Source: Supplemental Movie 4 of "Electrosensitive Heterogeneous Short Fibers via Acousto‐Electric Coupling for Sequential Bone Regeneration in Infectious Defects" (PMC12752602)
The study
The authors make short-fibre scaffolds carrying piezoelectric iron-doped barium titanate particles and conductive graphene oxide, drive them with ultrasound, and test the effects on bacteria, on cultured bone marrow-derived mesenchymal stem cells (BMSCs) from rats, and on infected bone defects in rats.

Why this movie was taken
It is one of four live-imaging movies of calcium in BMSCs "under different parameters". The text refers to them when discussing ultrasound intensity; intensities of 0, 0.5, 1 and 1.5 W/cm² (1 MHz, 50% duty cycle) are used in the study, but the condition in this file is not stated. Single panel, green on black, no labels. Green is a calcium probe, probably Fluo-4 AM (brighter when calcium rises), though the dye is not named for the movies. 61 frames; frame interval, scale and any time of ultrasound onset are not given.

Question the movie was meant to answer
Does the calcium signal in individual BMSCs change over time under this condition, and if so in which cells, how strongly and how often?

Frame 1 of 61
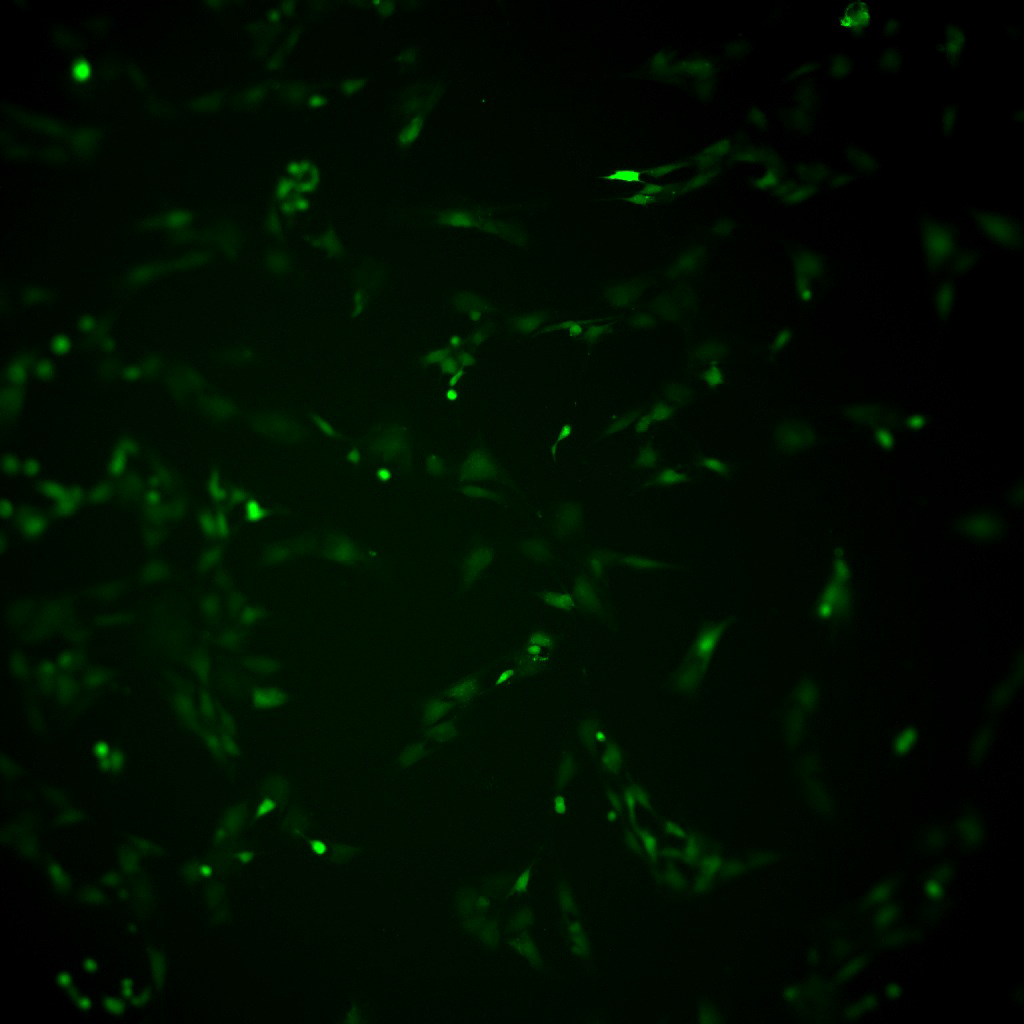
Bone marrow stromal cells keep cytosolic calcium low, near 100 nM in most resting cells, by pumping it out across the plasma membrane and into the endoplasmic reticulum. Opening of voltage-gated or mechanosensitive channels such as Piezo1, or IP3-driven release from the reticulum, can raise it within seconds. Released ATP or gap junctions can then pass the signal to neighbours, and in other work BMSCs also oscillate spontaneously. The experiment asks whether ultrasound, acting directly on the membrane or through charge on the piezoelectric fibres, drives such rises, which could feed into osteogenic programmes. Whether the stimulus is on here is unknown.

Most cells in this frame look to be at a low, fairly even baseline: spread, spindle-shaped cells, many joined in strands and clusters that would allow local signalling, carry dim calcium-probe signal. A minority are much brighter, notably one spindle cell at the tip of an upper strand whose immediate neighbours stay dim, so any elevation there is not shared. Many other bright cells are compact and round; their thickness, heavier dye loading or poor health could explain this as well as high calcium. With a single-wavelength probe, one frame cannot separate these; only change within each cell will, and focus differs between cells.

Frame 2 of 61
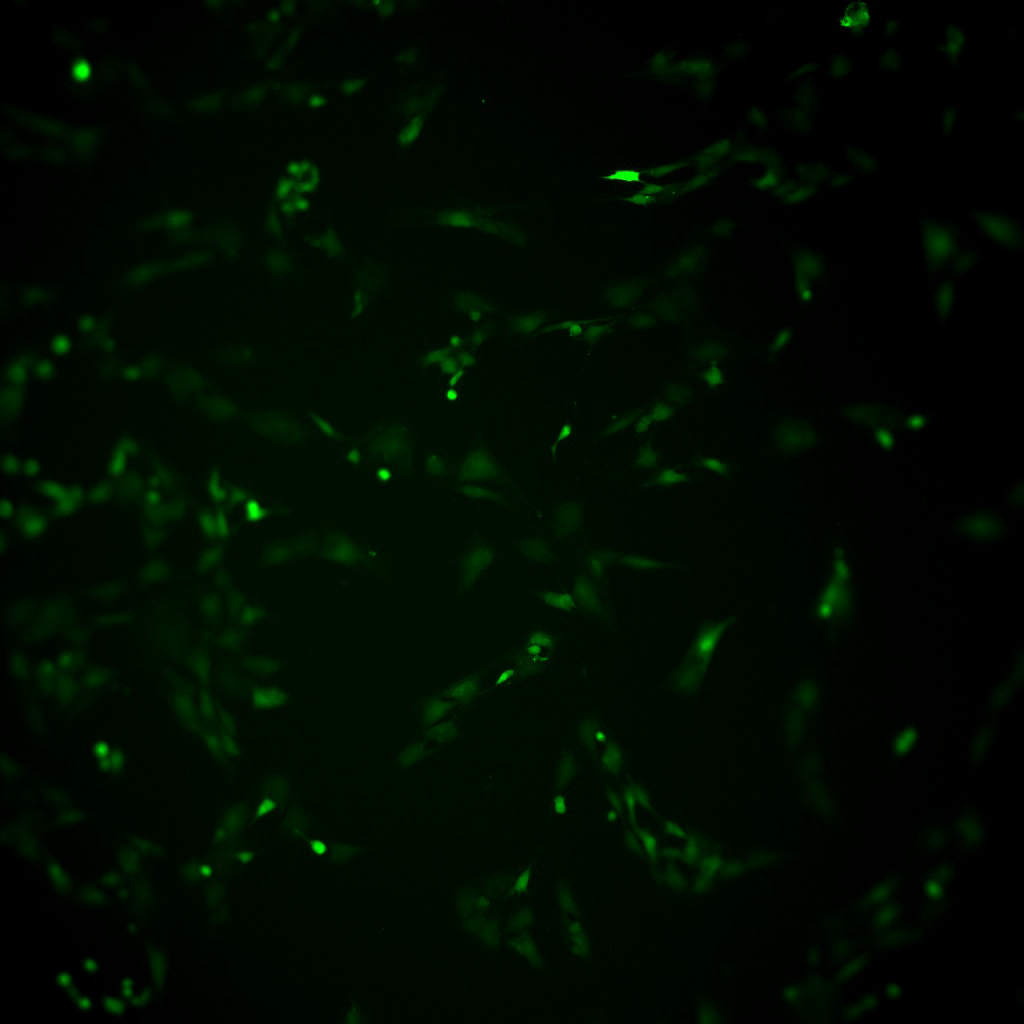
The stromal cells hold their calcium steady over this first interval: no cell switches on or off, and no rise passes along the strands or clusters. The bright spindle cell at the tip of the upper strand stays bright while the neighbours it touches stay dim. It has therefore neither recovered nor recruited them, although its signal looks saturated, so a modest change inside it would be hidden. The compact, round bright cells also hold their level, which fits heavy dye loading, thickness or lasting calcium overload as well as a slow transient.

The slight dimming across the field includes the cell-free background, so it probably reflects illumination or bleaching rather than calcium being pumped out. Pumps and leaks appear balanced in most cells, but with the frame interval unknown, a spike shorter than the gap between frames could have been missed.

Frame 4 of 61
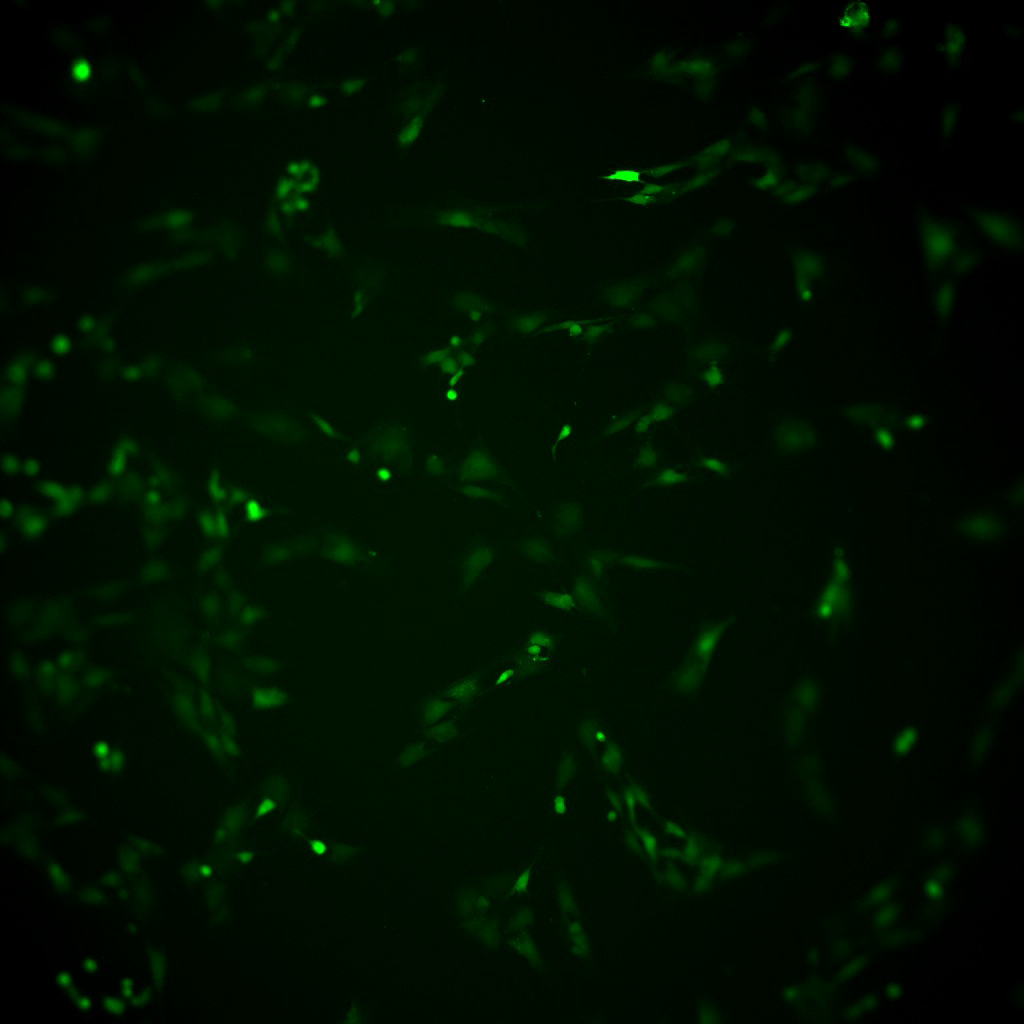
One stromal cell is already lowering its calcium: the bright upper member of an elongated, apposed pair in the open area right of centre loses about a quarter of its signal between frames 2 and 4, while its dimmer partner holds. A fall this fast, confined to one of two touching cells, fits plasma-membrane and reticulum pumps clearing calcium after a rise that began before the recording. A dim, spread cell near the centre begins to go the other way, brightening slightly, though one more frame is needed to call it a rise.

Most other cells hold steady and nothing passes along the strands. The bright spindle cell at the upper strand's tip stays isolated in its brightness, and the compact, round cells have not relaxed, so a brief spontaneous spike is less likely in those cells. The cell-free background also brightens here, unevenly across the field, so only changes larger than the local background can be read as calcium.

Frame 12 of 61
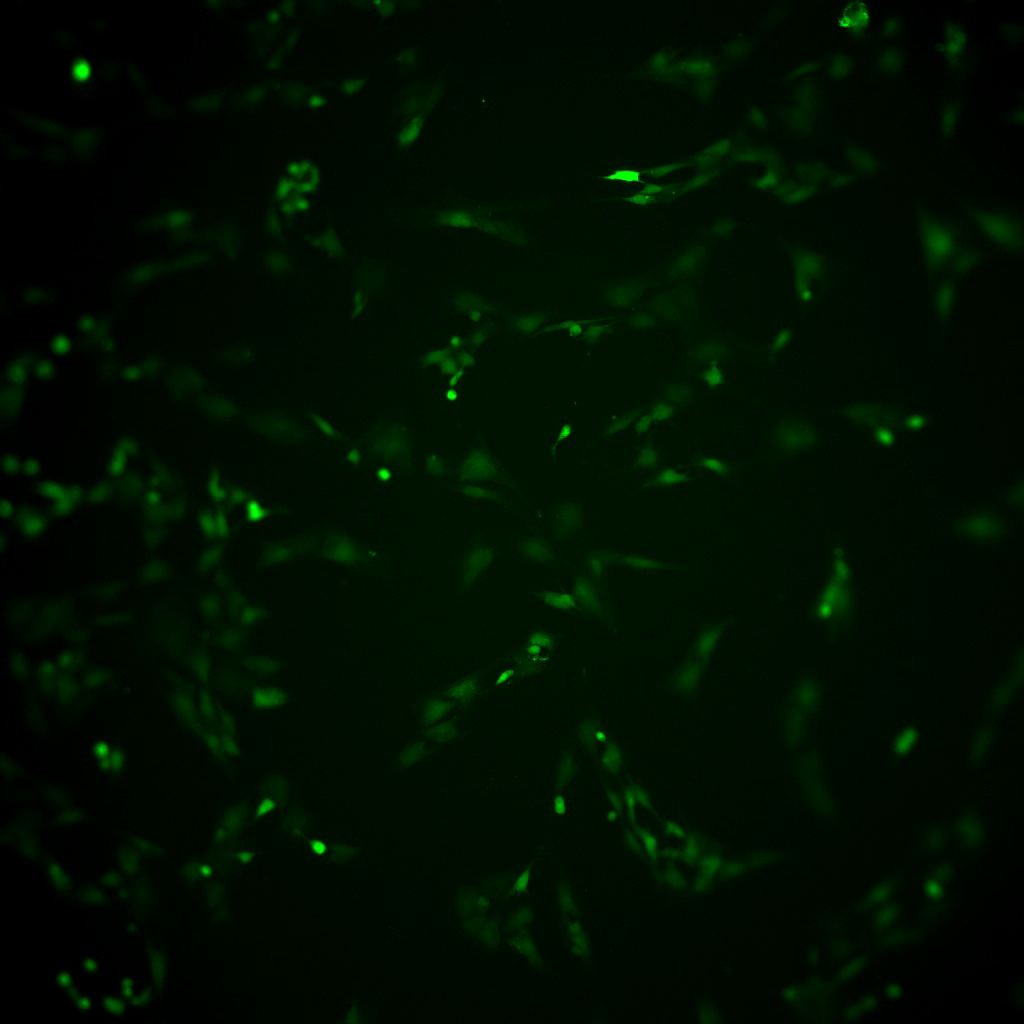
Individual stromal cells now fire separate calcium transients. The dim, spread cell near the centre rises by about three-quarters at frames 5 and 6, relaxes part-way and is raised again at frame 12, and a dim, elongated cell at the culture's left edge jumps by about 80% in one frame at frame 8 and decays over the next three or four. A fast rise with a slower fall is the usual form of calcium entry or IP3-driven reticulum release followed by pumping. A spread cell left of centre climbs more slowly, as if influx were outpacing clearance.

The upper cell of the pair right of centre completes its decline, ending near frame 10 at about 40% of its starting signal; the lower cell does not follow. The active cells are far apart or separated by quiet neighbours, with no sequential brightening along a strand, so each appears to be driven by its own channels and stores. The bright spindle cell and most compact cells stay constant. Whether ultrasound drives any of this cannot be told without its onset.

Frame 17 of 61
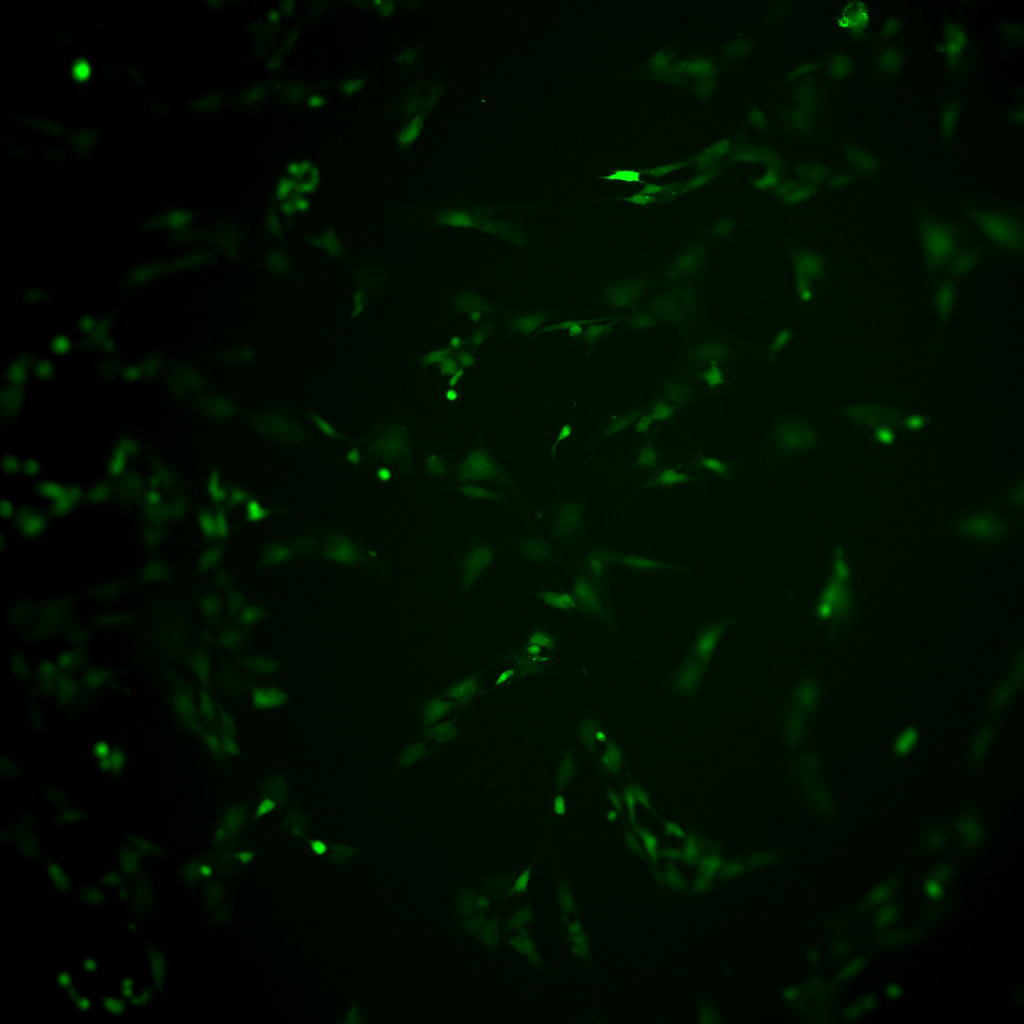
The upper cell of the pair right of centre raises its calcium again: its signal climbs by about half from frame 12 to frame 16 and starts to fall by frame 17. A decline followed by a rebound in one cell, with its partner unchanged, makes dye loss, bleaching or focus poor explanations and points to a second calcium release.

Other cells signal on their own schedules. A bright-bodied cell below the centre spikes at frames 13 and 14, while the larger cell touching it is on a slower, lower elevation. The spread cell left of centre reaches a peak about two-thirds above its start near frame 15. The dim, spread cell near the centre has returned to baseline, which ends its earlier transient. A triangular cell toward the upper right drops by about a quarter, and a bright compact cell in the left cluster loses about a fifth without moving, probably calcium clearance or partial dye loss. The touching pair below the centre might be coupled, but their different time courses do not show it. The bright spindle cell remains unchanged.

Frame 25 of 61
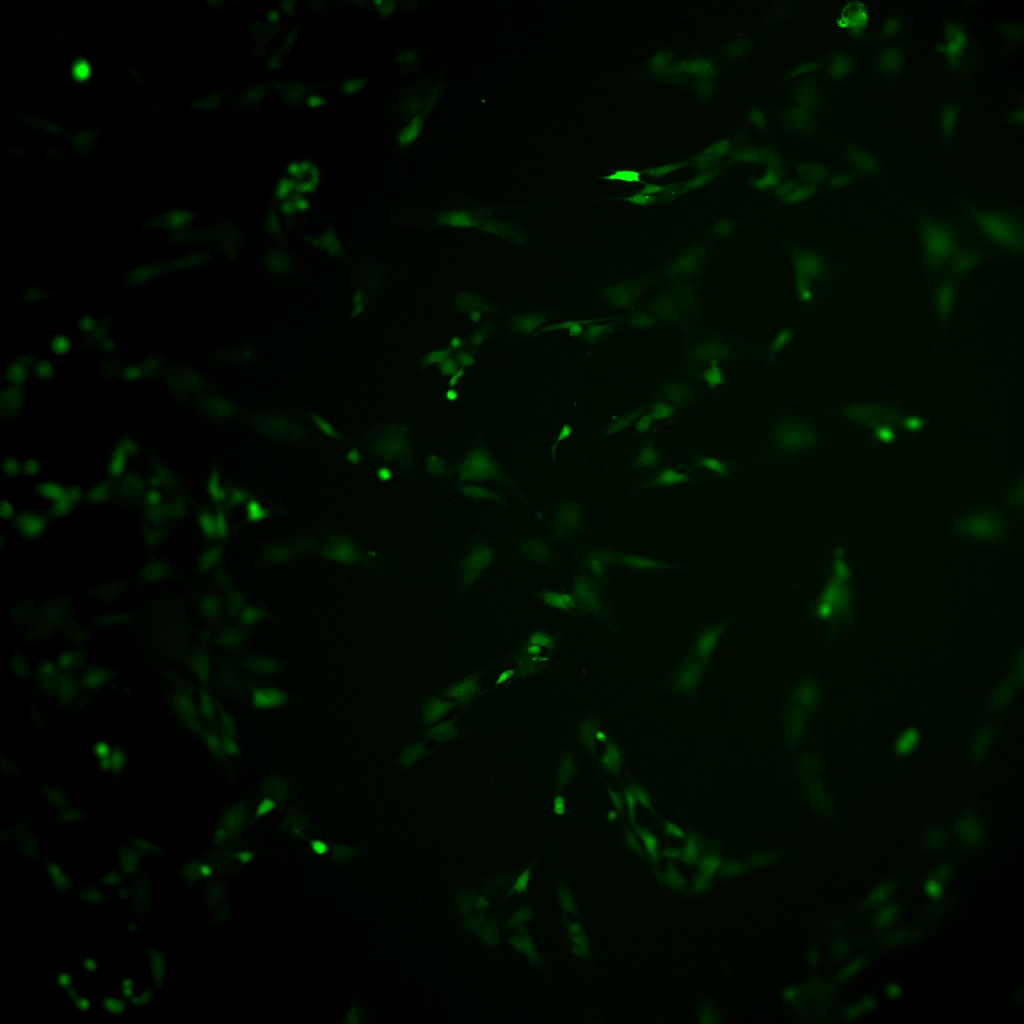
The dim, spread cell near the centre fires again, doubling its signal at frame 20 and returning to baseline within two or three frames; after its rise at frame 6 it is behaving as an oscillator. The dim cell at the left edge repeats too, near frame 24, about 16 frames after its first spike, and the bright-bodied cell below the centre has a second, smaller peak at frame 23. Repeated spikes of this kind usually come from cycles of reticulum release and refilling, supported by influx.

The upper cell of the pair right of centre has pumped down to its low level again, and the spread cell left of centre has also recovered. The oscillators do not peak together, so no shared pulse or wave is evident. A compact cell at the right has rounded up while brightening, which could be greater thickness as much as higher calcium. Cells keep their dye, so gross membrane tearing is unlikely. The background dims across much of the field, but the spikes are local and brief and are not explained by it.

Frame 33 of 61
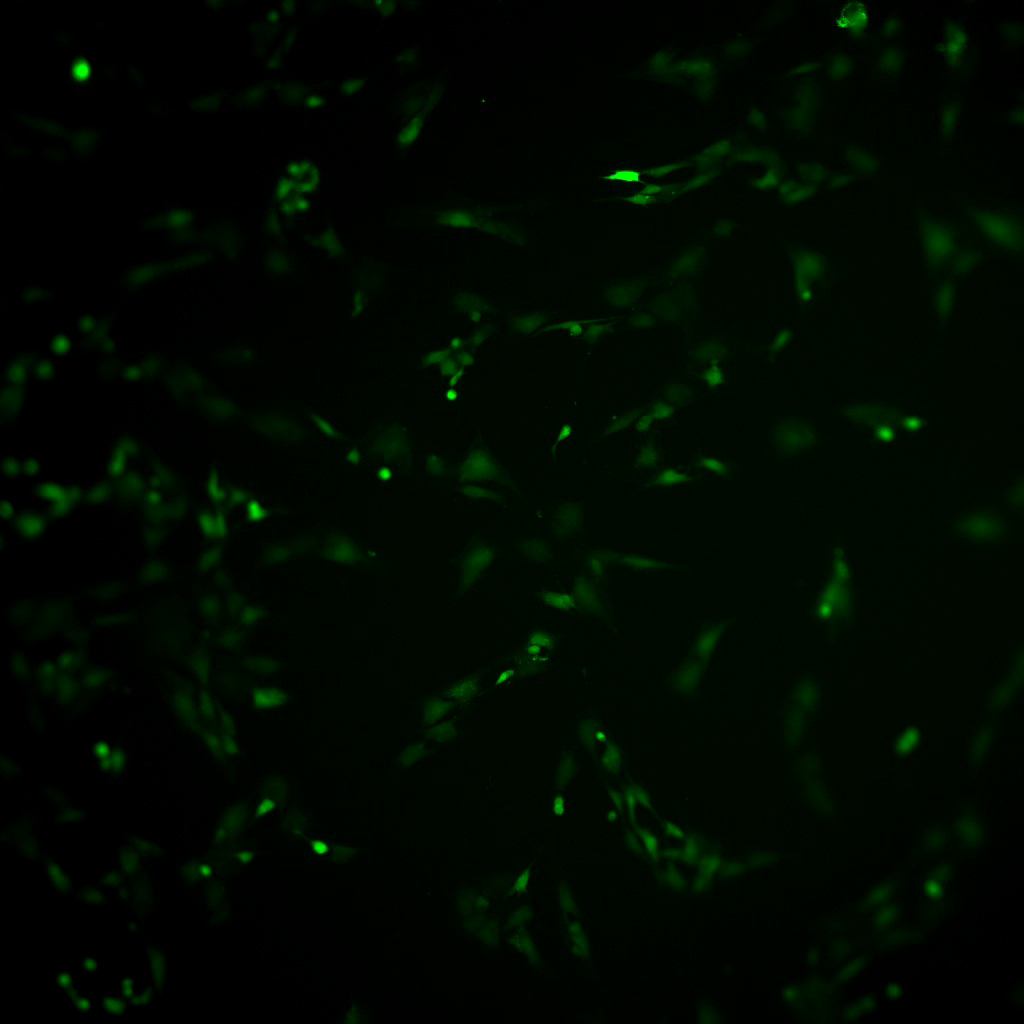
More stromal cells signal in this interval than before. The central oscillator doubles its signal again at frame 28, eight frames after its last spike, and the bright-bodied cell below it peaks at frames 30 and 31. A cell in the lower-left cluster, one in the lower-right strand, a spread cell in the left cluster and an elongated cell left of the central group each rise by roughly a third to a half between frames 29 and 33.

The near-coincidence could suggest a common trigger such as an ultrasound pulse or released ATP, but these cells are scattered and most of the population stays flat. The bunching is no more than a chance overlap of independent oscillators could plausibly produce, and the immediate neighbours are not recruited in order. In human adipose-derived MSCs, asynchronous spontaneous oscillations have a median interval of 100 s and a wide spread between cells (PMC4999807); these spikes look similar in kind, though their real timing is unknown. The pair right of centre, the bright spindle cell and the compact, round cells are steady.

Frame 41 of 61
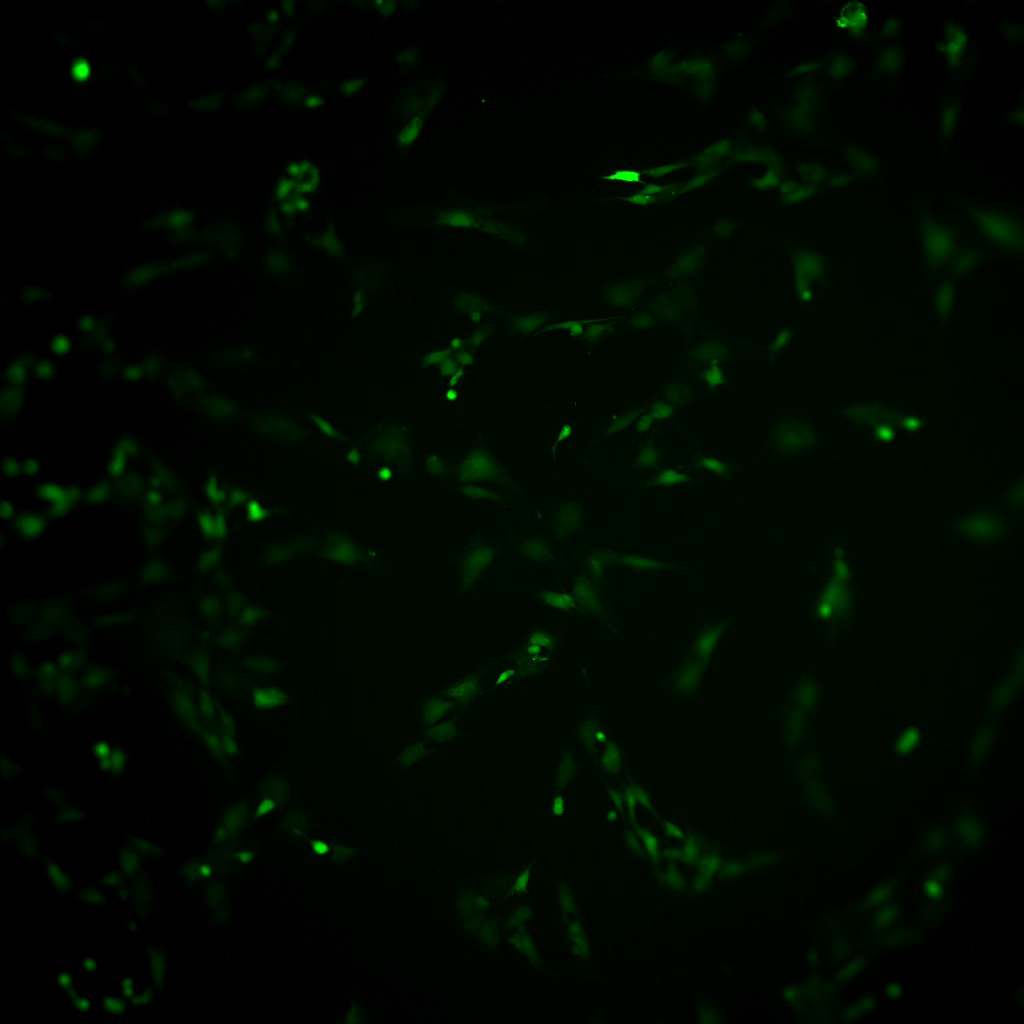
The oscillating cells continue while most of the population stays flat. The dim cell at the left edge doubles its signal again at frame 38, its third spike at an interval of 14 to 16 frames, so it keeps a fairly regular rhythm. The central oscillator rises more slowly and only by about half at frame 40, twelve frames after the last spike; a longer interval and lower peak would fit slower refilling of its stores, though that is a guess. The cell in the lower-right strand peaks a second time at frame 41.

The spread cell in the left cluster has recovered from its rise at frame 33, showing that its pumps clear the calcium within several frames. The upper cell of the pair right of centre stays low. The bright spindle cell keeps its tapered outline and signal, which makes heavy dye loading or a tolerated elevation more likely than lethal overload. Nothing spreads between neighbours, and no rise is shared by the population that would mark an ultrasound response.

